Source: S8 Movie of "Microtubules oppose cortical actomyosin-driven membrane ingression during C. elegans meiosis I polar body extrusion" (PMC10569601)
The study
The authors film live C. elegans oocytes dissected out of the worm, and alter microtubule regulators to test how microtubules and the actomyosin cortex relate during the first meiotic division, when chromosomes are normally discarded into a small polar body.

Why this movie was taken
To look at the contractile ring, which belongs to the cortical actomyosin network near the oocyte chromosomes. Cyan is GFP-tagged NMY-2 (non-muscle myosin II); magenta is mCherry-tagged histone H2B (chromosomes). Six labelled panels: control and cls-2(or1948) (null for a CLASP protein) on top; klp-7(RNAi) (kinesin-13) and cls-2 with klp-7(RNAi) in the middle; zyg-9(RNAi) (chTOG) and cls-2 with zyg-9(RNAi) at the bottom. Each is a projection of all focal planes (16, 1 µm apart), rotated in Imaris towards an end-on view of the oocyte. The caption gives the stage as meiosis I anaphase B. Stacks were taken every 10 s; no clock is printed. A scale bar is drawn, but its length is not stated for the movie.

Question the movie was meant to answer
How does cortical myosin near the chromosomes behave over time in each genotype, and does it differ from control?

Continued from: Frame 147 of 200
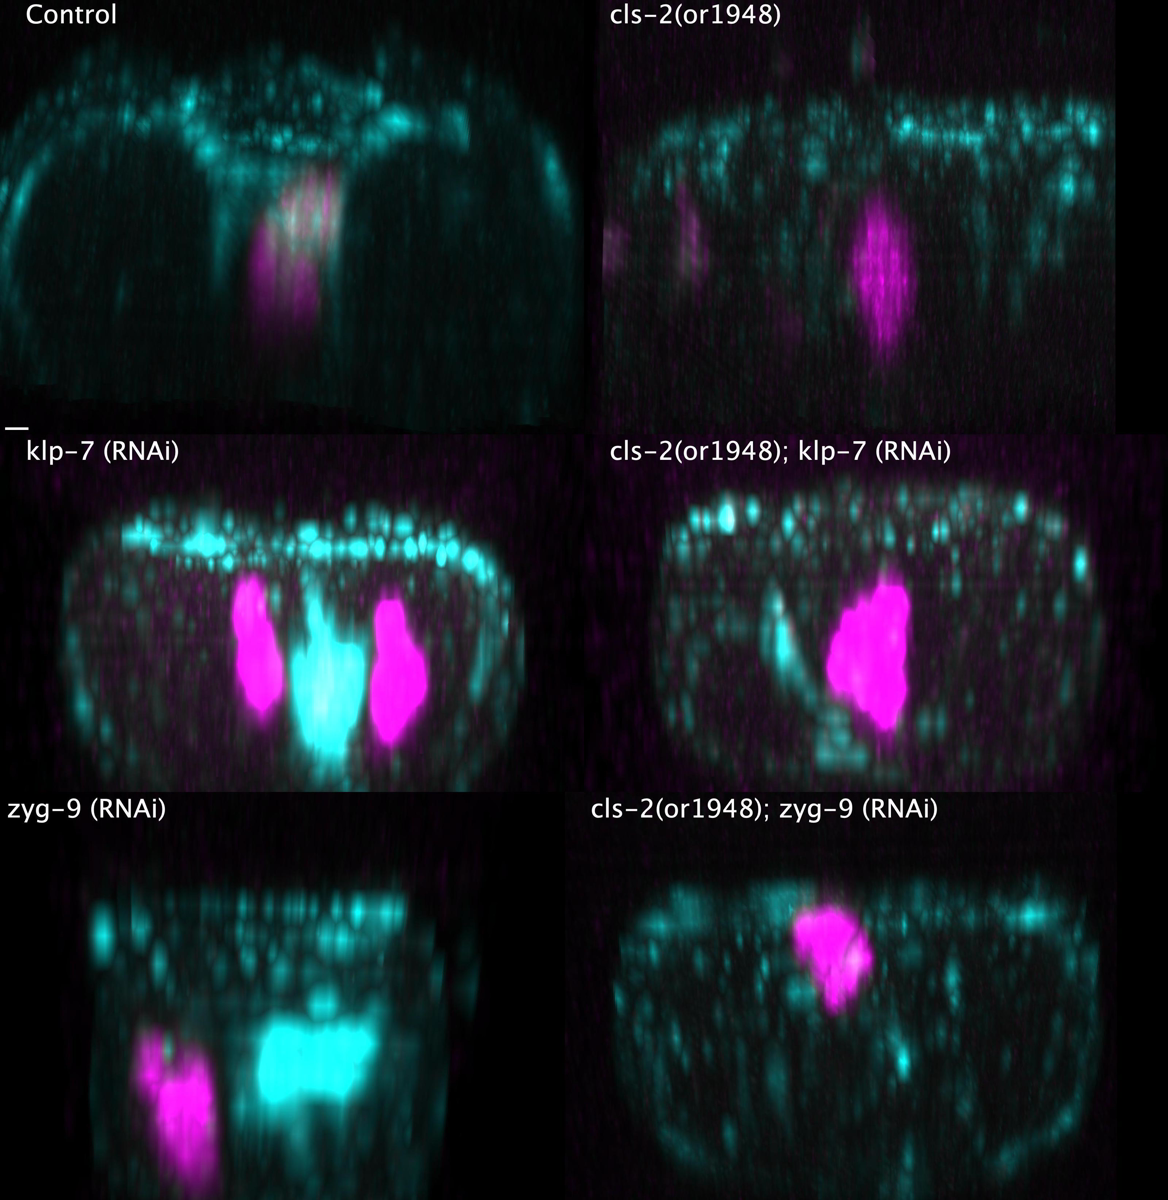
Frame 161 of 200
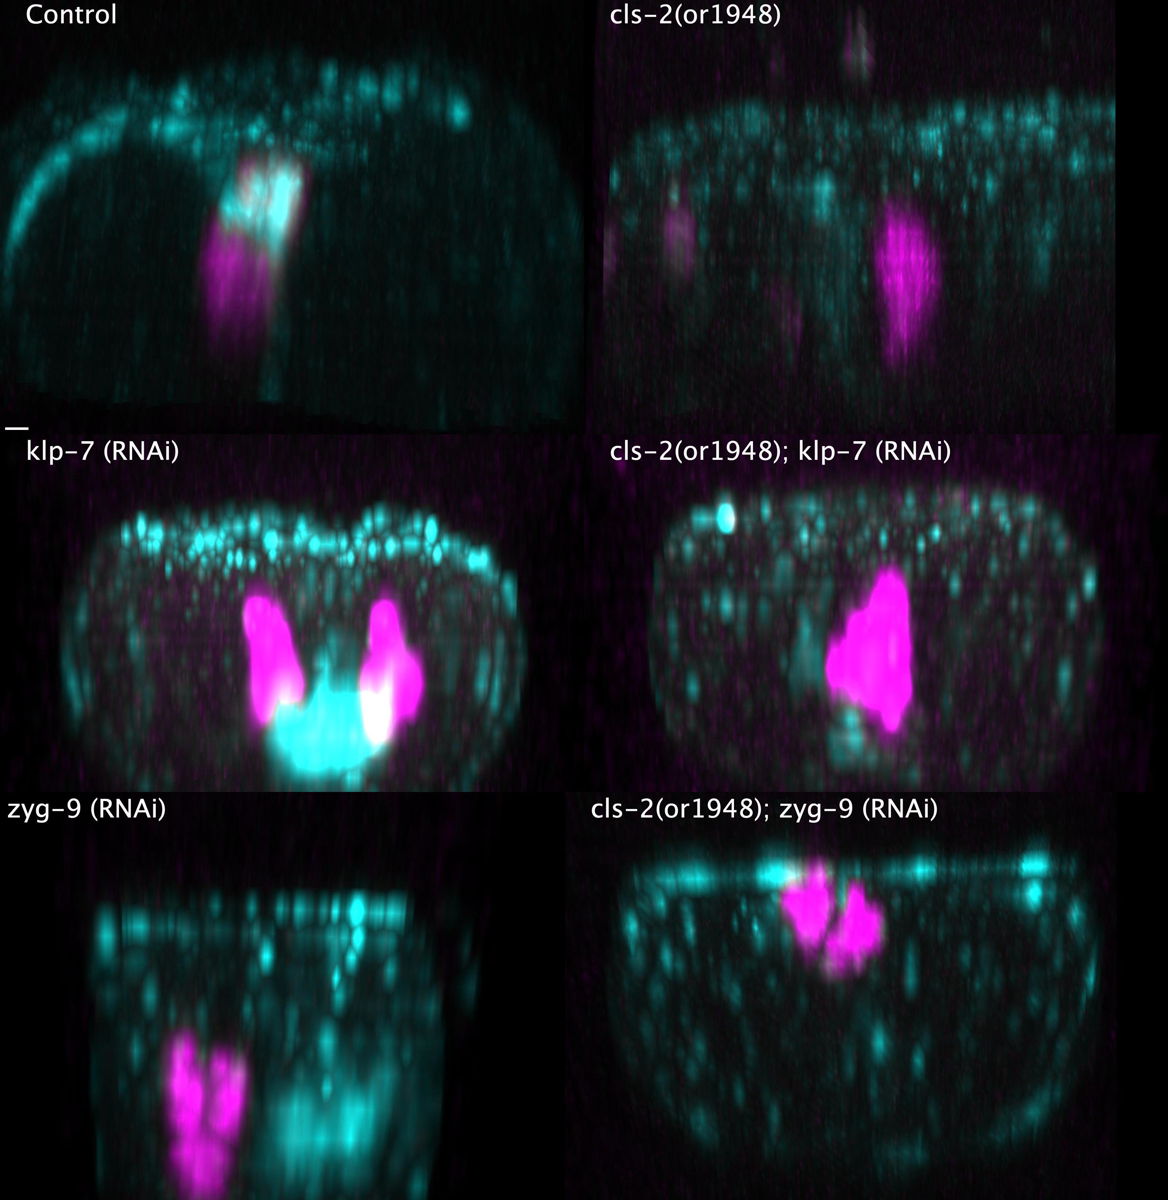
Contractile myosin is reaching its endpoints, and these differ by genotype. The control funnel loses its flared walls, and NMY-2 condenses into a short bright collar overlapping only one end of the chromatin, with a thin tail. This fits a ring tightened around or just inside the outgoing set, although scission is unresolved.

In klp-7, the block steps farther from the near surface and widens under both sets, overlapping their inner ends as its link to that surface fades. The sets tilt back into a V and have already begun to approach each other, losing about a sixth of their separation. Myosin that condensed between them is therefore not holding them apart; either the ring failed to close or a tilted ring was seen obliquely.

The zyg-9 block splits, dims and spreads, suggesting disassembly, while its chromosomes again form two lobes, both on the same side of it. The cls-2; klp-7 line dissolves beside an undivided mass, and cls-2 rebuilds only diffuse streaks. The cls-2; zyg-9 cap flattens into foci as its cluster cleaves into two lobes with no myosin visible between them, so this separation probably isn't furrow-driven.

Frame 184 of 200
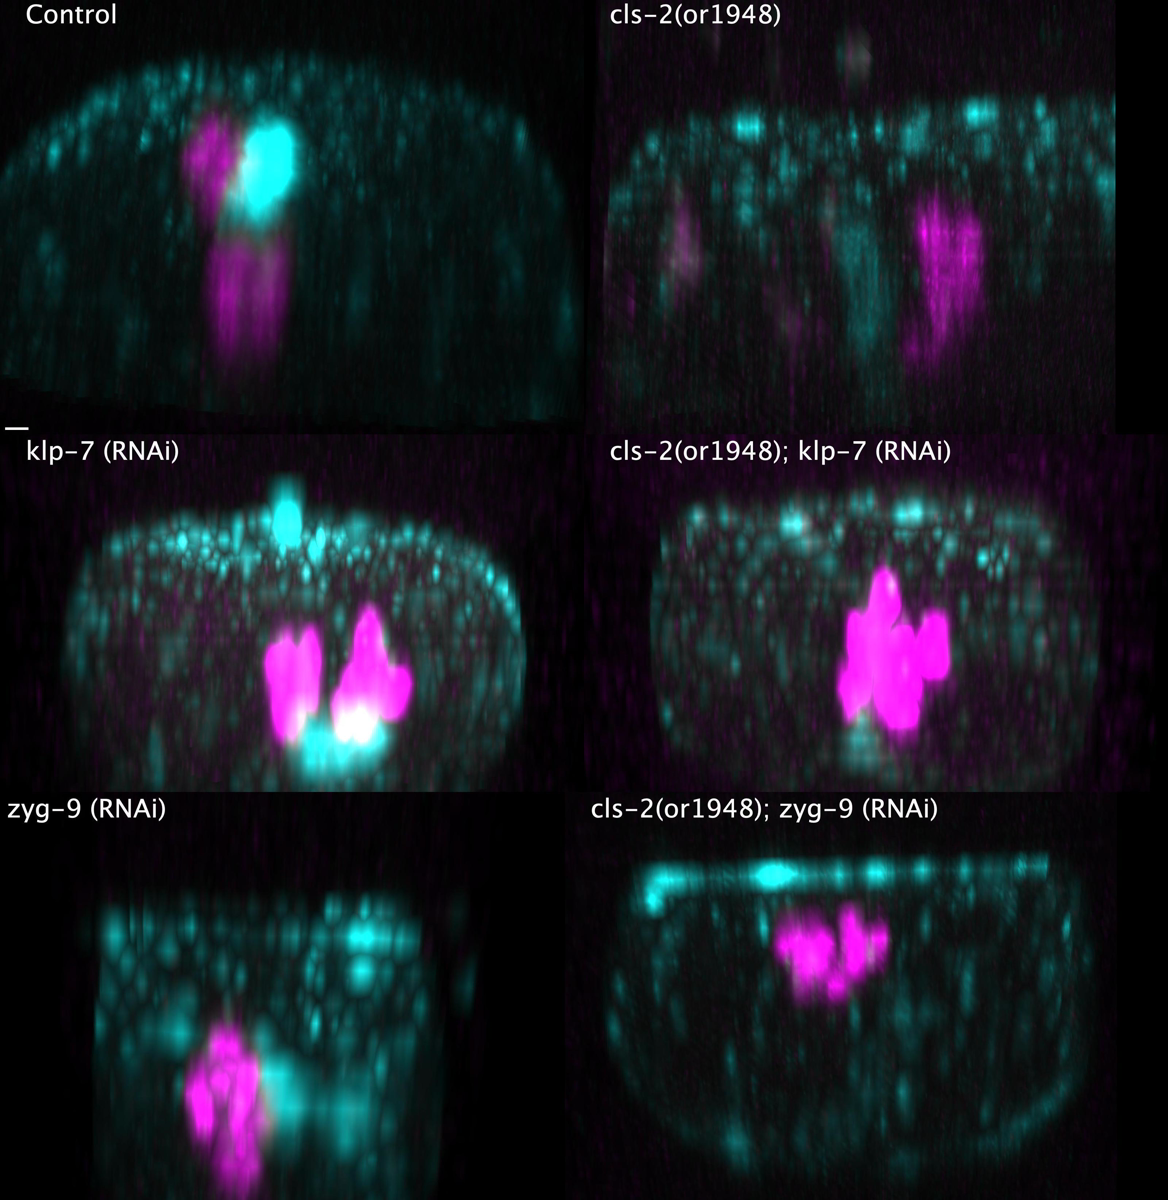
The control oocyte now looks as though its contractile ring has finished tightening between two chromosome sets. The NMY-2 collar abruptly condenses, within one stack, into a compact, bright ball and then changes little. One set emerges beside it and the other lies beyond its opposite end, as expected for a polar body set and a retained set, though membrane scission is not visible. The thin tail and the remaining cortical myosin fade, so activity away from the ring is relaxing.

No mutant reaches this arrangement. The klp-7 block shrinks and dims but stays against the inner ends of both sets, whose spacing falls by a further third, weakening the case for stable division. The zyg-9 chromosomes shift slightly back toward the near surface and gather into one lobed mass, with fading myosin still beside them. The cls-2; zyg-9 lobes part further, then rejoin as the cluster moves away from the near surface, so their separation was temporary. The cls-2 streaks condense into one diffuse side band, and the cls-2; klp-7 mass becomes multilobed without dividing.

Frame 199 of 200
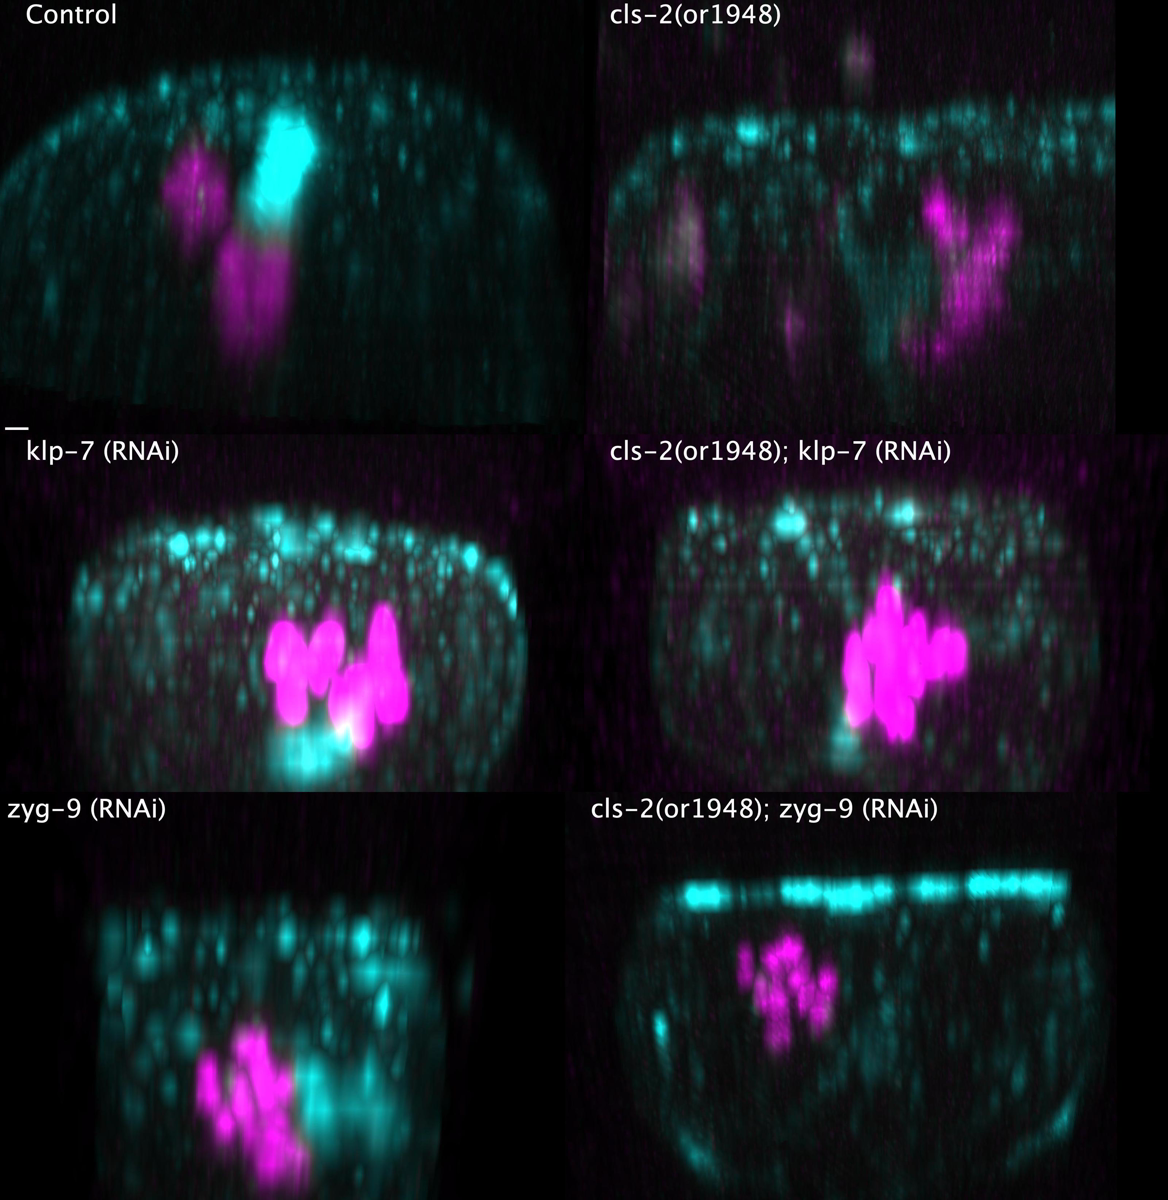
The control division appears to be settling into its outcome: the condensed myosin stretches into a thick rod abutting the retained chromosomes, while the outer set swings clear of it. Their wider separation supports segregation into polar body and oocyte, though membrane scission remains unresolved. The rod may be a remodelled ring or tube, with some of its length due to optical-axis blur.

Mutant chromosomes instead loosen without a stable partition. The klp-7 sets spread into lobes that meet above the persistent myosin block, further weakening the case for division. The cls-2; klp-7 and zyg-9 masses also become more lobed, probably as individual chromosomes loosen or resolve, with myosin remaining beside them. The cls-2 chromosomes branch as the adjacent band widens into a diffuse wedge.

In cls-2; zyg-9, near-surface myosin fades, then abruptly brightens into flat-edged segments while the cluster moves away from it and fragments. This panel steps to a new image every frame here instead of about every three, and the surface seems to cross the edge of the imaged depth, so the brightening need not be new assembly. The fragmentation is clearer, and no furrow separates the chromosomes.

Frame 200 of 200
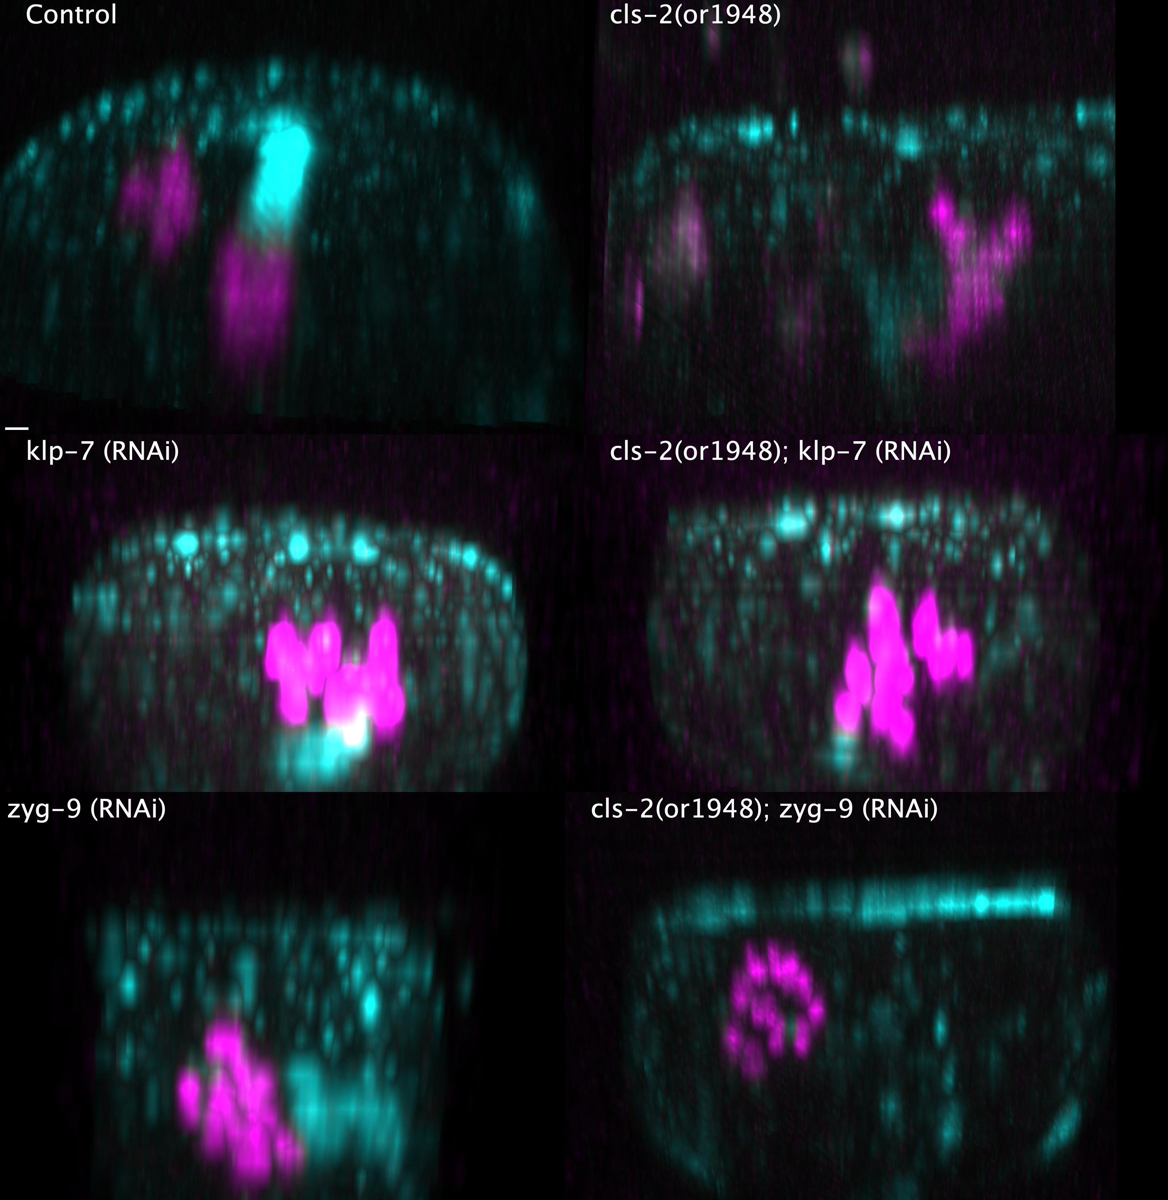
The control oocyte ends with its chromosomes partitioned: its outer set moves farther from the myosin rod and splits into two lobes, while the retained set stays against the rod's opposite end. That independent movement supports a separate polar body, though the membrane is still unseen.

The mutant chromosomes keep individualising without being partitioned by a furrow. In cls-2; klp-7, a cluster breaks away from the main mass, but myosin remains only at the mass's opposite end, so contraction probably did not cut it loose. The cls-2; zyg-9 chromosomes open into a ring of small bodies, perhaps rearranging around meiosis II microtubules, which are unlabelled. The bright segments on its near surface blur and dim on one side, as a change in focus or imaged depth would produce.

The klp-7 and zyg-9 myosin blocks persist, dim, beside lobed chromosomes, and the cls-2 wedge fades slightly. In these oocytes, myosin assembles and contracts in every genotype, but only control ends with a compact structure associated with lasting separation.

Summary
Polar body formation depends on NMY-2 contracting cortical actin into a ring that draws in near the anaphase spindle and separates one chromosome set from the other. We look along the oocyte at its chromosome-bearing pole, so ring sides appear as walls or arcs beside the chromosomes, and the bright upper layer is the oocyte's near surface. Each panel holds its stacks for about three frames (cls-2; zyg-9) to nine (cls-2; klp-7), so equal frame numbers are not equal times between genotypes.

In control, chromosomes are already split at frame 1. Myosin goes from a one-sided band to two flanks (35), whose spacing falls to about a third by 101, nominally 150 s. A band then spans the chromatin (118–136) and condenses into a collar (161) and a ball (166–184). By 200 it is a rod against the retained set, with the outer set well clear.

Every mutant also contracts, but differently. In klp-7, a wedge between two sets becomes a block at their widest separation (147), then the sets draw back together (152–186). In zyg-9, a thick arch condenses into a block beside the chromosomes (103–134). In cls-2, an off-centre arch and side folds form and regress. In cls-2; klp-7, two arcs flank one undivided mass like a large incomplete ring; one collapses by 119 and the other fades by about 160. In cls-2; zyg-9, a curved band breaks up and the chromosomes end as scattered bodies.

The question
Cortical myosin differs from control in all five mutant oocytes shown, but the movie answers the question only partly. Control myosin narrows around the chromosomes into a compact structure associated with lasting separation (103, 161, 184, 200). klp-7 and zyg-9 assemble strong contractile structures that condense without stable partition (103, 161, 200). cls-2 and both double mutants form transient arcs, folds or foci, with no convincing complete ring (55, 103, 161). This agrees with earlier work in which most cls-2 oocytes formed fragmented or partial NMY-2 rings that often collapsed into foci or bands [PMC7571700]. Losing these regulators therefore appears to disturb ring assembly, placement and stability more than contraction itself. One oocyte per genotype, stretched optical sections and no membrane or microtubule marker leave closure, scission, variability and mechanism unresolved.

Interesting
1. The zyg-9 and klp-7 structures condense without lasting chromosome separation (103–161). The authors' surface-view movie shows zyg-9 myosin lying partly between two sets before they gather on one side of it, and klp-7 myosin curving between sets that later come back together. Rings may start in a useful place but fail to stay closed around the spindle midzone. Confidence is moderate. Imaging membrane, tubulin and NMY-2 together at near-isotropic resolution would test this.

2. Control myosin persists as a rod touching the retained chromosomes while the outer set moves away (184–200). It may be a remodelled ring or midbody-like tube, possibly still anchored to the spindle. Confidence is low to moderate, because optical blur adds length. Septin, centralspindlin and membrane markers, with longer imaging, would help.

3. The cls-2; zyg-9 chromosomes separate into many small bodies although no furrow partitions them (197–200). Chromosome release and meiotic progression may continue without polar body extrusion. Confidence is high for dispersal and low for cause and speed, since this panel advances faster here. Counting chromosomes and following tubulin, cohesin and kinetochores into meiosis II would distinguish progression from spindle collapse.

